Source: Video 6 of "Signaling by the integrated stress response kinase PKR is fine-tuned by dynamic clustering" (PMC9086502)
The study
The authors use live microscopy of cultured human H4 neuroglioma cells to examine how PKR, one of the integrated stress response kinases, behaves when it is activated. They put the red fluorescent protein mRuby in the linker between PKR's RNA-binding and kinase domains, and trigger PKR with poly I:C, a synthetic double-stranded RNA mimic.

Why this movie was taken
It tests a catalytically inactive version of the protein, to ask whether kinase activity matters for PKR's behaviour in the cell. The cells stably express mRuby-PKR carrying the T446A mutation and are transfected with 2 µg/ml poly I:C. Single panel, greyscale; the signal is mRuby-PKR T446A, and brighter means more of the tagged protein. Confocal time-lapse, one image every 5 min for 90 min, with the time printed in the frame; the paper does not say exactly how time 0 relates to transfection. Scale bar 10 µm. Playback 5 frames per second.

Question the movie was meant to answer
Does the distribution of kinase-inactive PKR in the cell change after poly I:C, and if so how, when and where?

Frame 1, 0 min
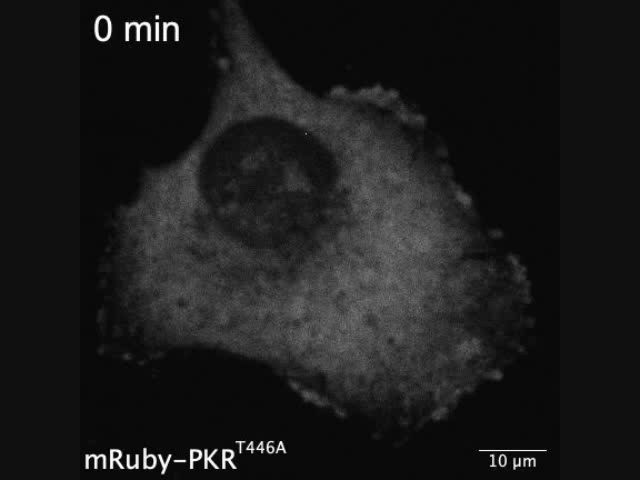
PKR is a soluble dsRNA sensor, and in this H4 cell the kinase-inactive T446A form is still spread evenly through the cytoplasm, with no bright clusters visible. From other work, PKR's two N-terminal RNA-binding domains grip dsRNA, which brings molecules close enough for their kinase domains to dimerise and autophosphorylate on the activation loop, including at T446. The active kinase then phosphorylates eIF2α and shuts down most translation initiation. The alanine at 446 blocks that activating step but leaves the RNA-binding domains intact, so poly I:C should still be bound. The experiment therefore asks whether RNA binding and assembly can relocate PKR without catalysis.

The nucleus largely excludes mRuby-PKR, as expected for a mainly cytoplasmic protein, though faint patches inside it are probably nucleoli, where a small PKR pool has been reported. Small dark spots in the cytoplasm are probably vesicles or other organelles that the soluble protein cannot enter. The thin lamella is dim, while its edge carries brighter, irregular patches; these are most likely ruffles, where folded membrane holds a thicker layer of cytoplasm, rather than PKR assemblies. The cell is well spread, and nothing yet shows that PKR has responded to dsRNA.

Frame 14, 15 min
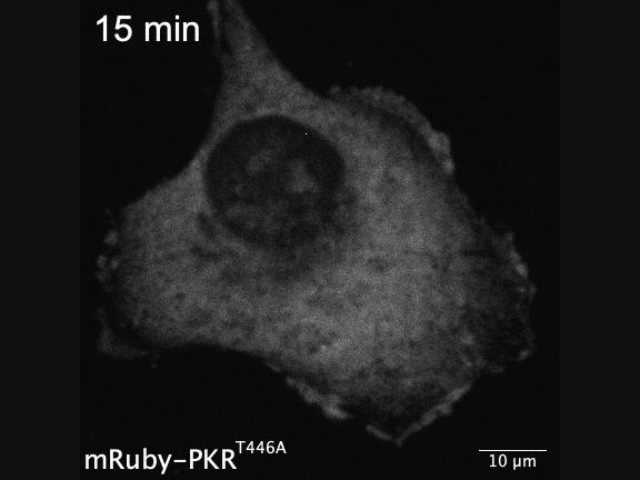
PKR T446A remains dispersed through the cytoplasm at 15 min, so the sensor has not visibly assembled. The nucleus still excludes it to the same degree, and the faint nucleolus-like patches persist. A faint speck in the cytoplasm below the nucleus stands slightly above its surroundings at the same place at both 10 and 15 min, so it is probably a real small body rather than noise, but it is far too dim to call an assembly. The delay says little yet about the mutation: transfected poly I:C must usually be taken up and escape endosomes before cytosolic PKR can meet it, and small PKR–RNA complexes would be invisible at this resolution.

What does change is the cell margin. Scattered edge patches merge into longer bands within 5–10 min, and the lower edge pushes out to a sharper corner, while the shoulder beside the tapering process smooths and draws in. This rapid remodelling supports the earlier reading of ruffles, probably driven by actin turnover, with PKR simply filling the folded cytoplasm. The cell remains spread and motile.

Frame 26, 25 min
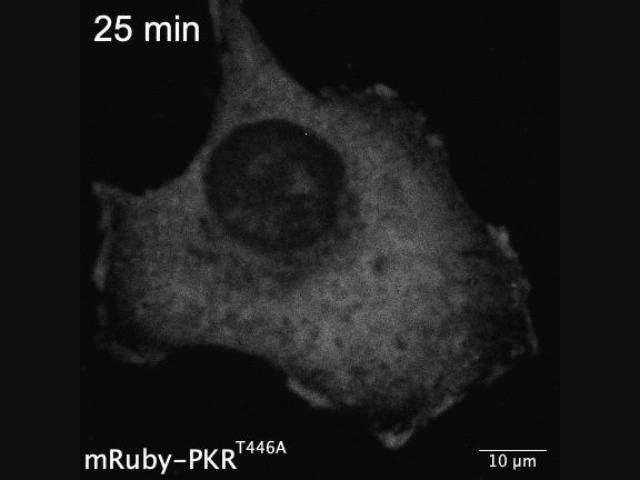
PKR T446A is still dispersed through the cytoplasm at 25 min and still largely kept out of the nucleus, so the sensor has not visibly assembled. The faint speck below the nucleus seen at 10 and 15 min is gone by 20 min, so whatever small body it was did not seed a growing cluster. A single tiny bright point near the right margin is too isolated to call an assembly.

The cell keeps reshaping its edge. The left shoulder sends out a small irregular protrusion by 20 min, which becomes a pointed corner with a straight, brighter rim by 25 min. Meanwhile the broad ruffle on the upper right side breaks into a few patches. Protrusion in one place and loss in another fits local actin turnover rather than a PKR response.

Dark, PKR-excluding spots stand out more clearly in the lower cytoplasm. They are probably vesicles, perhaps endosomes or macropinosomes, but a small focus shift could also reveal them, and nothing shows whether they carry poly I:C.

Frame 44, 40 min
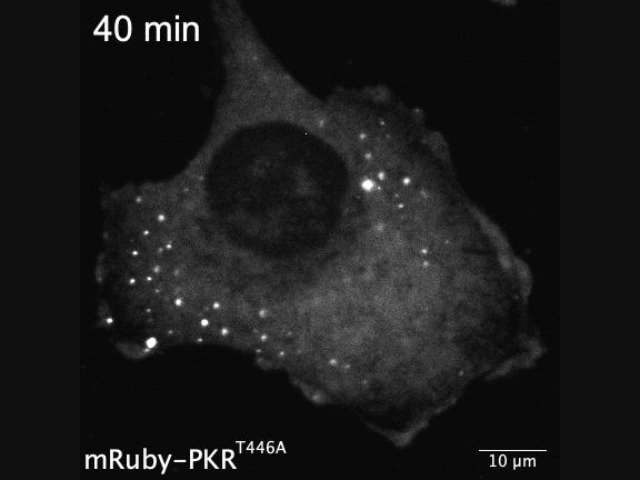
Kinase-inactive PKR now assembles into clusters, so the tagged molecules need neither their own catalysis nor phosphorylation at T446 to relocate; unlabelled endogenous PKR, if present, could still help build the clusters. In other work, catalytically dead K296R PKR also joins poly I:C foci, in cells lacking normal PKR (PMC9388085). Faint specks and one brighter spot appear in the left lobe by 30 min, and about 30 or more bright, rounded clusters are there by 35 min. Between 35 and 40 min a second group appears beside the nucleus on the opposite side, including one about 1–2 µm across, with a few more scattered below. The nucleus gains none.

The left-lobe clusters largely hold their positions, so the second group probably formed locally rather than travelling there. Poly I:C escaping from endosomes at different places and times would explain this; RNA spreading through the cytosol is an alternative. Multivalent RNA binding and PKR dimerisation probably contribute. Diffuse PKR in the left lobe falls by about a quarter between 25 and 30 min, before the visible clusters hold more than a trace. Soluble protein should remix across the cell well within 5 min, so local thinning or focus explains a lasting regional dip at least as well as capture into complexes too small to see.

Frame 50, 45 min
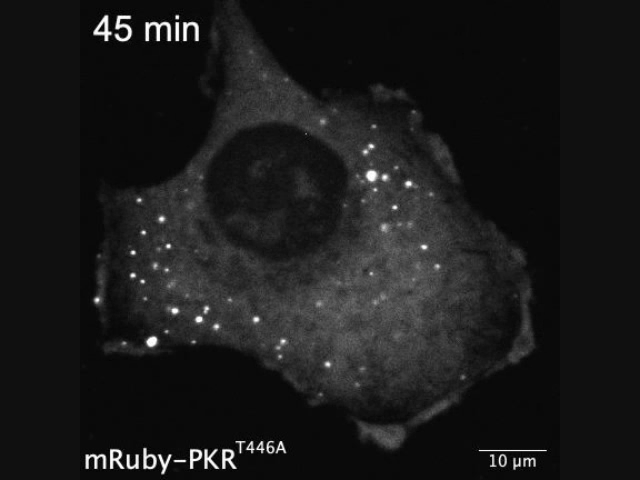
Kinase-inactive PKR keeps its clusters and adds small ones in cytoplasm that had few or none, so assembly continues without catalysis. Faint new specks appear through the central cytoplasm below the nucleus and at the base of the tapering process, probably where poly I:C has arrived later or in smaller amounts. The nucleoplasm still forms no clusters, but its nucleolus-like patches look crisper, so a slight focus shift could account for some of the new specks.

The left-lobe clusters barely move, while those along the lower edge of the lobe shift together by about 1 µm, suggesting that the surrounding cytoplasm or cytoskeleton carries them. The large cluster beside the nucleus moves a similar distance and looks rounder, without obvious growth. Diffuse PKR remains plentiful, so the clusters have captured only part of the soluble pool. Ruffles keep remodelling along the outer margin, showing that the cell stays active during assembly.

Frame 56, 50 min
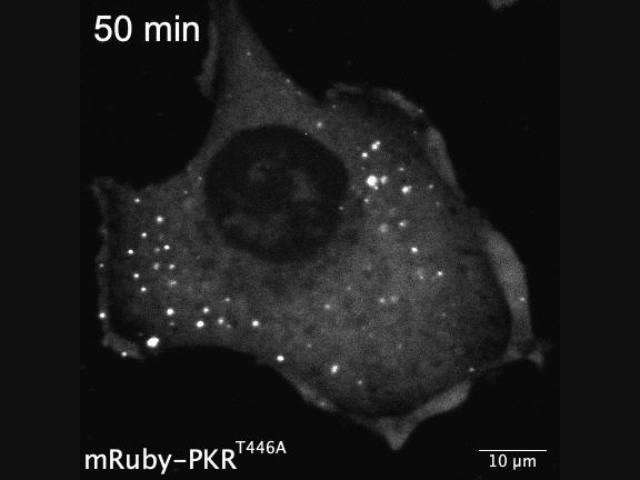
Kinase-inactive PKR keeps its clusters, and the response now looks more like rearrangement than a new wave of assembly. Several faint specks in the central cytoplasm, including a close pair, persist with only small shifts, so these at least are probably real assemblies rather than a focus effect; a few near the tapering process are no longer visible. The left-lobe array stays nearly fixed.

Near the lower margin, a tight group of three clusters gives way to one bright spot, and a nearby round cluster becomes lobed. Clusters may be touching and merging, as mobile protein–RNA assemblies can, but five-minute sampling and movement out of the focal plane leave this unproven. The nucleus still forms none, and soluble PKR remains abundant.

The outer margin swells from a narrow rim into a broad ruffle carrying a small cluster, while the edge beneath it draws inward. Diffuse PKR probably just fills this thicker fold, so the cell remains actively motile.

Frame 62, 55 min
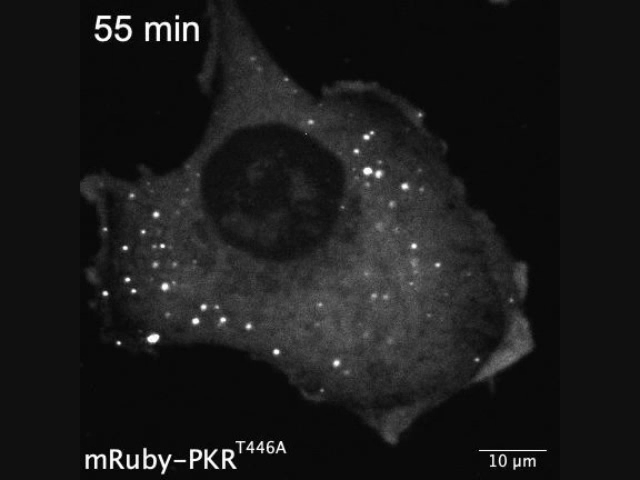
Kinase-inactive PKR stays clustered, with no new wave of bright clusters and no loss, although a few more faint specks now dot the broad lobe, where small assemblies may be starting. Most clusters can be matched across the interval, so the assemblies last at least minutes without catalysis. Some change shape. The lobed cluster near the lower margin becomes compact, and the dim companion of the large cluster beside the nucleus becomes bright and round. Fusion followed by relaxation, or continued PKR recruitment, could explain this, but so could movement through the focal plane. The close pair in the central cytoplasm stays separate, so proximity does not guarantee merging.

Clusters beside the nucleus move together by about 1–1.5 µm, farther than the nucleus itself, probably carried by cytoplasm as the cell reshapes. The broad outer ruffle collapses into a small remnant and a triangular fold at the lower corner, while a small cluster remains near the former ruffle. This supports diffuse PKR merely filling the fold. The nucleus still forms no clusters.

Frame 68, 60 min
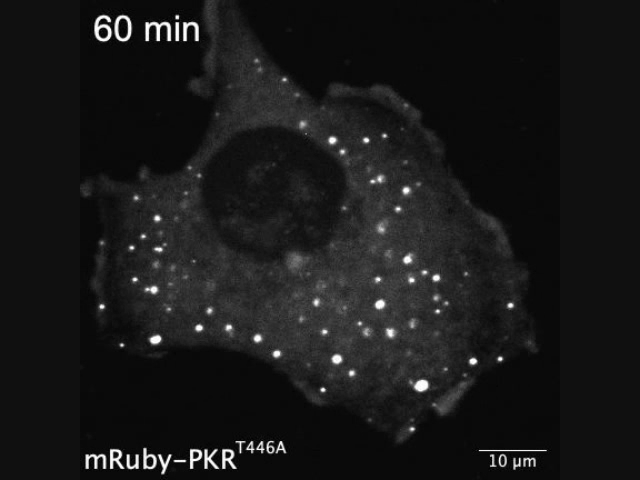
Kinase-inactive PKR assembles in a second wave, now in the broad lobe on the side away from the first clusters, so the apparent pause at 50–55 min was not the end of the response. Within 5 min this lobe goes from mostly faint specks to dozens of bright clusters, including one about 2 µm across near the lower margin, while the left-lobe array changes little. More than half of the lobe's clusters lie within 1.5 µm of a faint speck seen 5 min earlier, about twice the chance rate, so many probably grew from small seeds. The regional timing favours a later local release of poly I:C, though RNA spreading through the cytosol remains possible.

Diffuse PKR drops abruptly across the whole cell, by about a quarter in the broad lobe and 10–20% in most other regions, while the clustered share of the signal roughly doubles. A step this sudden is not gradual bleaching and fits clusters drawing on one freely mixing soluble pool, although a focus shift could add to it. A bright cluster sits where the close central pair was, so the pair may have merged and recruited more PKR. The large cluster beside the nucleus cannot be matched confidently. Hazy patches are probably out-of-focus or looser assemblies.

Inside the nuclear outline, about three very fine, dim puncta appear for the first time. They may be small nuclear assemblies, or lie in the thin cytoplasm above or below the nucleus. The lower corner fold largely collapses.

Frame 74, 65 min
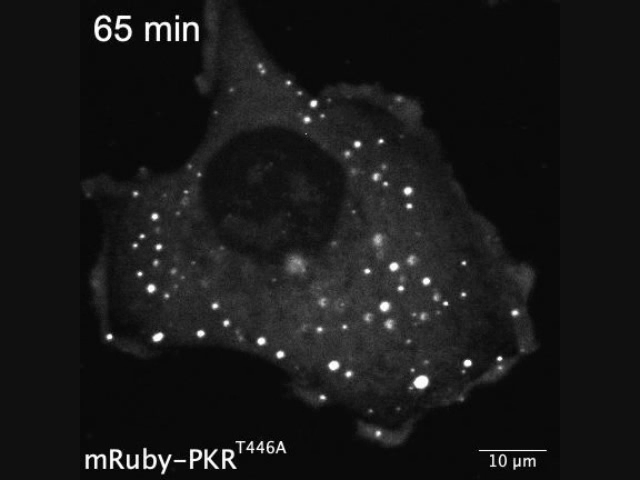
Kinase-inactive PKR keeps its clusters, and after the second wave the response shifts mainly to rearrangement and consolidation. In the left lobe, two close groupings each become a single compact spot, as expected if neighbouring assemblies merge. The largest cluster, near the lower margin, enlarges slightly, to about 2.1 µm across, with small satellites still beside it; it could be absorbing neighbours or recruiting more PKR. Fusion would suit fluid assemblies, but focus changes could mimic it.

Two clusters now stand out at the base of the tapering process. One probably brightened nearby; the other could have assembled there or moved from beside the nucleus, since a bright cluster there can no longer be matched.

Several hazy patches persist, some mottled or crescent-shaped. That weakens a simple out-of-focus explanation and raises the possibility that PKR coats RNA-carrying vesicles or lipid complexes, though neither is labelled. Within the nuclear outline, about four fine puncta now stand out, two of them matching spots seen 5 min earlier, so they are lasting bodies rather than noise; they remain tiny beside the cytoplasmic clusters. Along the lower margin, the cell raises a new fold containing a cluster, probably carried there by edge remodelling.

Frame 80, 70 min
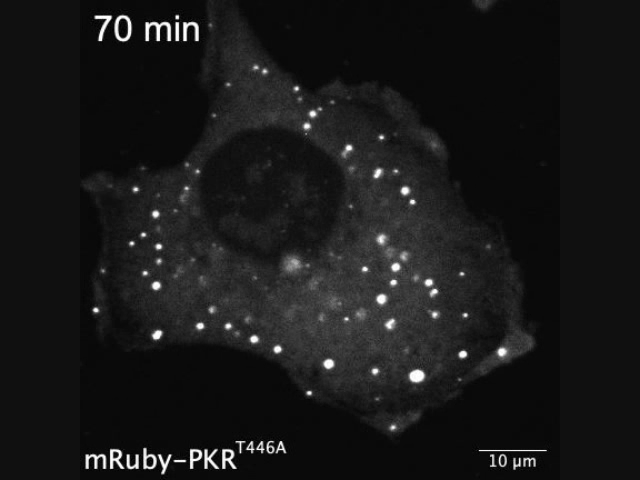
Kinase-inactive PKR continues to consolidate, with no new wave of assembly. In the broad lobe, several hazy, mottled patches become brighter and more compact while keeping roughly their places: one is now a strongly lobed cluster, another is notched, and similar lobed forms appear beside the nucleus. Small PKR–RNA assemblies may be coalescing on a shared vesicle or lipid–RNA complex, or PKR may be loading onto a structure that already holds RNA. Other patches, including the large one just below the nucleus, remain diffuse, so this conversion is uneven; focus could contribute.

The largest cluster loses its visible satellites but stays the same size, so absorption is possible but not shown; the satellites may simply have left the focal plane. At the lower corner, two small clusters give way to one brighter spot, perhaps by merging or by arrival of the unmatched cluster from the nearby margin. The lower fold draws in with its cluster still inside, supporting passive carriage by the edge. Diffuse PKR remains plentiful. The fine puncta within the nuclear outline increase to about seven, still very dim.

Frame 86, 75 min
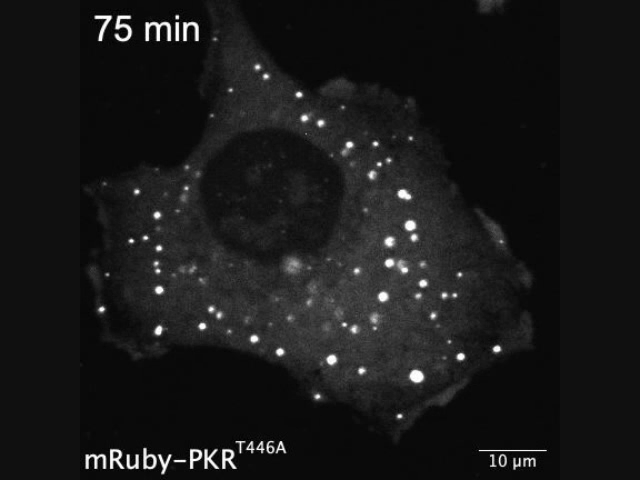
Kinase-inactive PKR stays clustered, and the strongest change is again rearrangement within the broad lobe. Beside the nucleus, a large cluster now touches a smaller one, and another bright cluster with a small companion lies about 5 µm below. The earlier separated pair may have come into contact while new PKR assembled below, or it may have moved down as a unit; its similar spacing makes that plausible, but five-minute sampling cannot decide.

Consolidation is not uniform. A lobed cluster in the lower cytoplasm can no longer be matched with confidence, and a mottled, hazier patch lies nearby, so part of the apparent compaction may be rotation or focus. The largest cluster looks rounder at the same place, as a fluid body relaxing would, though rotation could look similar. The left-lobe array and the large hazy patch below the nucleus barely change.

The lower-right corner fold collapses while its cluster persists, and new ruffles form elsewhere, again separating edge remodelling from PKR assembly. About seven fine puncta remain within the nuclear outline, most keeping their places.

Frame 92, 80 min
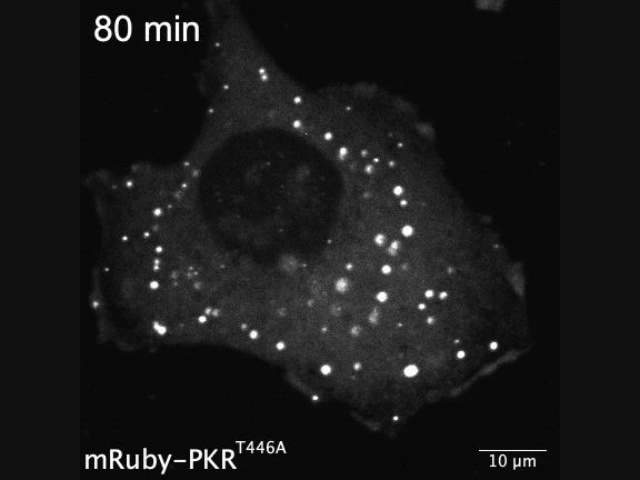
Kinase-inactive PKR remains clustered with no new wave, and the interval shows that contact between assemblies does not guarantee fusion. The touching pair beside the nucleus now appears as two spots about 2 µm apart, so they had probably only been adjacent or overlapping in projection. The pair below it becomes a single large cluster, perhaps after absorbing its companion, although the companion could have left the focal plane. Farther out in the broad lobe, two neighbouring small clusters give way to one slightly elongated spot, which also suits merging. The largest cluster becomes more oval, as expected from recent fusion or deformation.

A mottled patch about 2 µm across appears below and to the right of the nucleus, where 75 min showed no comparable body. PKR loading onto an RNA-bearing structure could explain it, as could entry into focus. Two clusters in the tapering process draw together until they almost touch. Most of the left-lobe array holds still, but one body near its lower margin lengthens from about 1.5 to 2.4 µm and gains signal, and three clusters beside it draw close. Ruffles turn over along the margin. About eight fine puncta lie within the nuclear outline.

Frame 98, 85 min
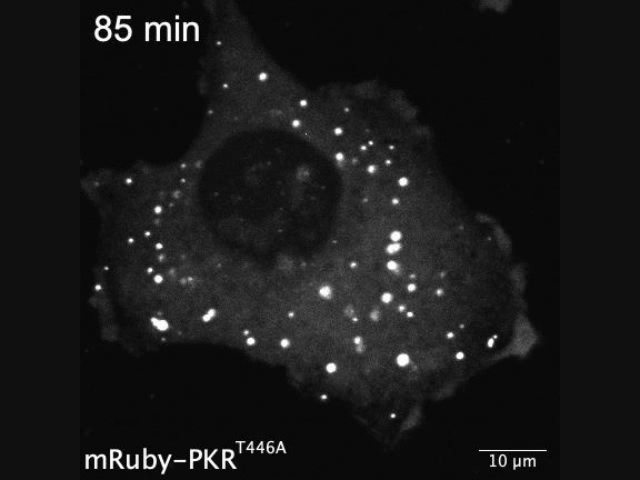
Kinase-inactive PKR consolidates further, and several hazy bodies give way to compact clusters. The mottled patch that appeared below the nucleus at 80 min is probably the brighter cluster now about 2.5 µm away, which carries about a quarter more signal. Beside it, two lobed, uneven bodies are replaced by a bright touching doublet in a short column of clusters. Continued PKR loading or coalescence on RNA-rich structures would explain this; since several fainter patches also fade, focus may contribute.

The best evidence for merging is in the tapering process, where the two clusters that drew together at 80 min become one larger spot. Its signal is close to that of the pair combined, as fusion predicts. In the left lobe, three neighbours give way to one elongated, two-lobed body, perhaps caught mid-fusion, while the larger two-lobed body near the lower margin stretches to nearly 3 µm. The largest cluster turns from oval to round, as expected if a fluid assembly relaxes, though rotation could look similar.

About 10 fine puncta now lie within the nuclear outline. One nucleolus-like patch also gains a bright, hazy round body, more than doubling its contrast; PKR may be loading there, or a cytoplasmic body may lie above or below. The cell gathers its lower-right ruffle into a triangular fold.

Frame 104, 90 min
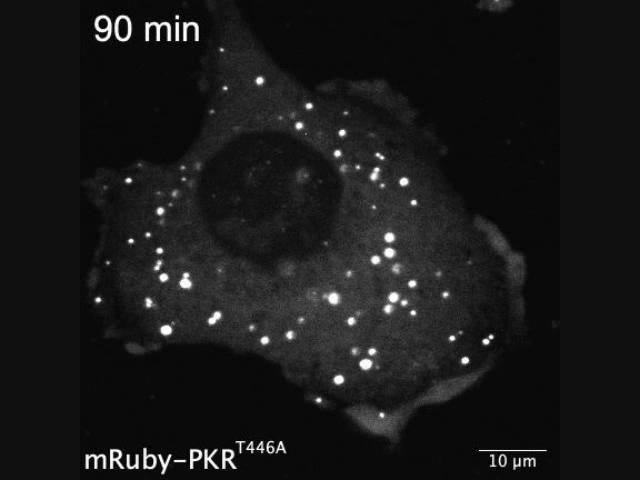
Kinase-inactive PKR ends the recording still clustered, with rearrangement continuing and no sign of dispersal. The larger two-lobed body in the left lobe becomes one rounder spot, but loses about 40% of its signal, while a new cluster carrying roughly the missing amount appears about 4 µm away. That fits a body splitting better than fusion finishing, although focus could contribute; other poly I:C-induced PKR foci are known to undergo both fusion and fission (PMC9388085). The smaller two-lobed body to its right keeps its form without merging fully. A bright cluster with a small companion now sits where the left lobe had only hazy spots, suggesting further PKR loading or entry into focus.

What had been the largest cluster probably moves about 5 µm toward the cell centre and appears smaller, while neighbours shift less and in other directions, so bulk flow alone does not explain it. The lower margin raises a broad fold still holding its small cluster. The fine puncta and the hazy round body within the nuclear outline persist.

Overall, dispersed PKR clustered regionally from about 35 min and again near 60 min, almost entirely in the cytoplasm.

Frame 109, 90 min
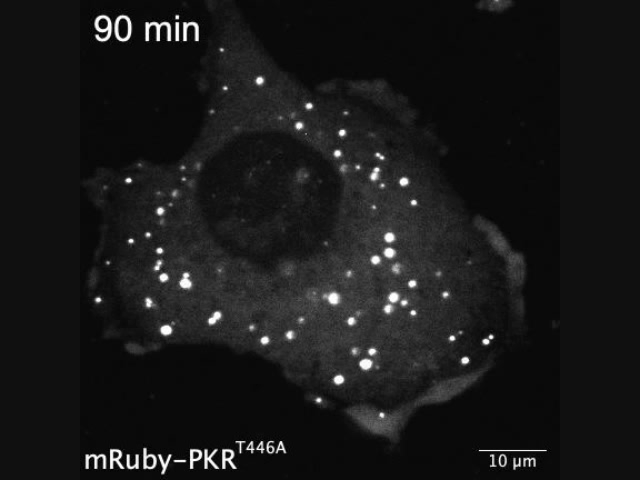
Kinase-inactive PKR shows no further change, because this is the same 90 min time point held on screen: every cluster, touching pair and marginal fold matches the previous frame. The match therefore says nothing about how stable the clusters are, or whether the touching pairs resist fusion.

The end state is a mixed one. Compact, round PKR assemblies sit throughout the cytoplasm beside a few hazy bodies below the nucleus. They hold at least about 15% of the cell's signal, more if the brightest are clipped in the display, and most PKR remains soluble between them. As the cluster count has been steady since about 60 min, the amount of RNA rather than the supply of PKR probably limits assembly. Within the nuclear outline lie the nucleolus-like patches, about 10 fine, dim puncta and one hazy round body, which could be in the nucleus or just above or below it.

This movie shows that T446A PKR relocates into lasting cytoplasmic clusters after poly I:C, probably through RNA binding and PKR–PKR contacts. With no wild-type cell here for comparison, it cannot show whether kinase activity alters the timing, size or eventual dispersal of clusters.

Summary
PKR senses cytosolic double-stranded RNA through paired RNA-binding domains. In other work, RNA binding brings kinase domains together for autophosphorylation, including at T446, and active PKR phosphorylates eIF2α. Here alanine replaces T446, leaving the RNA-binding domains intact. From 0 to 25 min, PKR stays dispersed in the cytoplasm and largely excluded from the nucleus. Faint specks appear by 30 min, and about 30 or more clusters fill the left lobe by 35 min, followed by another group on the opposite side of the nucleus by 40 min. A second wave populates the broad lobe between 55 and 60 min. Diffuse PKR then drops abruptly throughout the cell, most on the broad-lobe side, as expected if clusters draw on one soluble pool, though focus could contribute. From 65 to 90 min the cluster count is steady while neighbours merge, separate or gain PKR. Clusters and abundant soluble PKR both remain at 90 min. From 60 min, fine dim puncta also collect within the nuclear outline, reaching about 10. The margin keeps ruffling throughout.

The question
Yes: kinase-inactive PKR changes from dispersed to clustered after poly I:C. The frames at 0–25 min show no convincing clusters; 30–40 min show onset, 60 min the second wave, and 90 min persistence. Bright clusters form throughout the cytoplasm, region by region; only tiny puncta and one hazy body appear over the nucleus, and these may lie above or below it. The movie answers when and where clearly for this one cell. It only partly shows whether kinase activity matters: T446A can join clusters, but unlabelled endogenous PKR might help build them. Other work supports independence from catalysis: K296R PKR enters poly I:C foci in cells lacking normal PKR, and is more enriched than wild type; the foci even form without PKR, with other RNA-binding proteins (PMC9388085). Wild-type cells in the study's other movies cluster over a similar period and keep clusters past 100 min, while a kinase front-to-front interface mutant clusters far less, so contacts between kinase domains probably matter more than catalysis. Without a matched quantitative comparison or a no-RNA control, this movie cannot prove poly I:C dependence or reveal effects of catalysis on timing, size or dispersal.

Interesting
1. Clusters arise in separate regional waves (35–40 and 60 min). Local endosomal release of poly I:C could set the timing. The pattern is clear, the cause a guess; labelled poly I:C with galectin-3 as a membrane-damage reporter, or cytosolic microinjection of RNA, would test it.

2. Clusters appear to merge and also to split. A pair in the tapering process becomes one rounder spot by 85 min with about the pair's combined signal, whereas a two-lobed body in the left lobe loses about 40% of its signal by 90 min as a new cluster appears 4 µm away. Some pairs touch without merging. I am fairly confident in the first fusion, less in the split or in fluidity; fast volumetric imaging and photobleaching recovery would help.

3. Hazy, mottled bodies, some crescent-shaped, appear among compact clusters, and one below the nucleus at 80 min probably brightens by 85 min. PKR may be loading onto RNA-carrying vesicles or lipid complexes. Confidence is low because focus could contribute; labelled RNA, lipid and endosome markers, then correlative electron microscopy, would test it.

4. About 10 fine puncta collect within the nuclear outline after the second wave, several lasting many minutes in place. They are real but their depth is unknown; optical sections with a nuclear-envelope marker would show whether PKR assembles inside the nucleus.

